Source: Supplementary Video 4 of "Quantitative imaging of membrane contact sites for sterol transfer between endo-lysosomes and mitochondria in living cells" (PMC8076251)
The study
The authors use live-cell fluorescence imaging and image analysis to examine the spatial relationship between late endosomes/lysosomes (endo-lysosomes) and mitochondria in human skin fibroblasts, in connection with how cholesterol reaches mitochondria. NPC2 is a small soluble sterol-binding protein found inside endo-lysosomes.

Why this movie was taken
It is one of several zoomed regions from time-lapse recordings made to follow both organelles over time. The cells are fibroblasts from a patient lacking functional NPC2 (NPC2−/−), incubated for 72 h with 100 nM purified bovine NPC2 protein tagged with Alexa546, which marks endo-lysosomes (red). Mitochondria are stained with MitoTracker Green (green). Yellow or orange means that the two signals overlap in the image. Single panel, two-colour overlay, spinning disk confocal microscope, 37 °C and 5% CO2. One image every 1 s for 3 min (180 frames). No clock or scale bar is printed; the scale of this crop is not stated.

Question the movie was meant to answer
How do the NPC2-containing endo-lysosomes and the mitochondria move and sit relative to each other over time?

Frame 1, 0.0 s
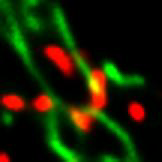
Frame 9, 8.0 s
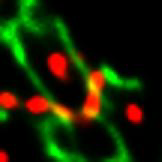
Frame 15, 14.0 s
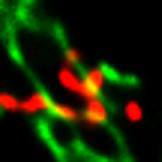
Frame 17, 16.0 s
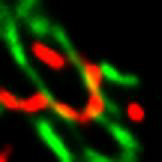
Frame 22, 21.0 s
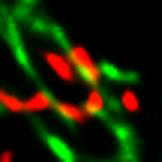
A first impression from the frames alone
Endo-lysosomes part where a mitochondrion crosses and become continuous when it leaves. Frames: the long NPC2 compartment narrows exactly where the MitoTracker tubule crosses and becomes two bodies at that point by 10 s. On the opposite tubule, two NPC2 bodies stay distinct while a mitochondrion runs between them (8-21 s), then form one continuous strand by 25 s, after the tubule has withdrawn. The two cases are mirror images. Known: in other cells mitochondrial contacts can regulate lysosome dynamics and untethering. Inference: a crossing mitochondrion may act as a constriction site or spacer that biases endo-lysosome splitting and joining, the reverse of the usual lysosome-marks-mitochondrial-fission idea. With only two cases, coincidence or stacking in depth is quite possible. The strand also pinches at 55 s with no strong mitochondrial crossing, so mitochondria are not required for narrowing.

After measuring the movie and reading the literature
Lysosome gap closes as a mitochondrion pulls away
At one site, two neighbouring lysosome-like compartments with a mitochondrion running through the gap became one continuous strand within about four seconds of the mitochondrion pulling away, but across six movies gaps closed no more reliably after a retreat than otherwise, and the claimed mirror-image cut by a crossing mitochondrion is not in the pixels.

The decisive test came out against the idea. Across this movie and five others, gaps between endo-lysosomes later closed at 3 of 19 sites where a mitochondrion had retreated, 28 of 139 where it stayed and 59 of 339 with none. That screen does recover the reader's clear event. Per frame the count leans the other way (16% against 9% and 8%), but on few independent sites, and longer-followed sites have more chances to join, so a weak effect is not excluded.

Of the two proposed mirror-image cases, one holds. The central compartment does form a waist at 9-12 s, but between mitochondria: the MitoTracker peak lies 9-11 pixels away on the upper body and a second tubule crosses the lower one. Red at the waist never reaches background and the waist widens again by 13-14 s, so this is reversible pinching. A later separation at 21-25 s is at another point, has only middling green, and flickers back.

On the left strand a dim gap with a mitochondrial tubule through it persists from 6 to 22 s, apart from bridging at 11 s. At 23 s the tubule has gone from the strand, its upper part shortened. Red in the gap rises from 129 to 247 by 26 s and stays high to 53 s, without a focus change. This is seen. Against a simple spacer, the gap was also bridged at 5 s, under the tubule; it pinched at 55 s without a crossing; and before retreat gap red rose, not fell, with mitochondrial signal (rho +0.60).

Necks in this movie are modestly greener than the compartments they join, and a carved control shows the measure works, but Videos 5 and 9 show the opposite and the other three are too sparse. Changes in green at a neck do not predict changes in red.

My inference is crowding: bodies packed beside tubules move into space that opens. Fusion, touching and stacking in depth cannot be told apart with a luminal dye, saturated display and one plane; cause is untested.

The paper already cites this movie for endosome fission coupled to mitochondrial dynamics. Figures 7-9 and S8 do not plot split or join sites. The nearest known result is that mitochondria mark 86 of 97 lysosome untethering events in HeLa cells, where parting accompanies mitochondrial release; the order here is reversed. What remains new is one event, of low interest unless volumetric data show an excess.

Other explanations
1. Coincidence of tip retraction and body contact, about 20%. For: joining is as common without retreat. Against: filling begins in the same second.
2. Mitochondrion as real spacer or constriction ring, about 8%. For: case 2 timing; neck enrichment in this movie; per-frame lean 16% vs 9% and, in this movie, 20% of 49 vs 10% of 641 in 5 s. Against: case 1 misses the crossing; bridging at 5 and 11 s; opposite sign in Videos 5 and 9; site counts equal.
3. Stacking in depth in a single plane, not excluded and overlapping with the others. The central body is crossed in yellow overlap at 0-6 s with little narrowing, and the paper says 2D contacts may lie above or below.
4. Contact-driven untethering by Fis1/Mid51/Rab7, about 5%. It predicts parting when the mitochondrion leaves; case 2 is the reverse.
5. Display limits: red saturates at 255, and images are deconvolved and JPEG-compressed, so a thin bridge or narrow gap may be hidden. Focus jump rejected.
6. An unlabelled ER or actin collar: untested.

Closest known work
PMC9437119 (passages opened; HeLa, 2022), nearest: mitochondria mark 88.7% of inter-lysosomal untethering events (86 of 97) against 27.7% expected, and mitochondrial release goes with lysosomes parting. Same: mitochondrial contact linked to lysosome separation, and tethering distinguished from fusion. Differs: here bodies join after the mitochondrion leaves; no spacer role in the passages read.
PMC8076251 (source, opened): says endosome fission is coupled to mitochondrial dynamics, from this movie; no joining after withdrawal.
PMC11245118 (opened in part): ER-associated actin marks endosome, lysosome and mitochondrial fission sites. Same: another structure marks the neck. Differs: ER and actin.
PMC9274145 (search opening only): ER contact sets endosome bud fission.
PMC8429648 (search opening only): lysosomes at mitochondrial division sites, the opposite direction.
Left as new: one event of joining after retreat, without a rule.

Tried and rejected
Focus jump at 22-23 s: rejected. Repeated frames: none found. Case 1 as fission at a crossing: rejected. First retreat screen (3 of 19 retreat, 18 of 141 stay) used a criterion too early for slow filling and scored case 2 as not joined; its planted control was caught in 68% of retreat neck-frames; replaced by a later window, which catches case 2. The criterion was changed after seeing this, so it favours the reader. Both screens look at a fixed pixel, so moving gaps can be missed or falsely joined. The coupling test in a check had no planted control. Shortest-path routing in case 2 jumped between structures in some frames, so a column-wise kymograph was used.

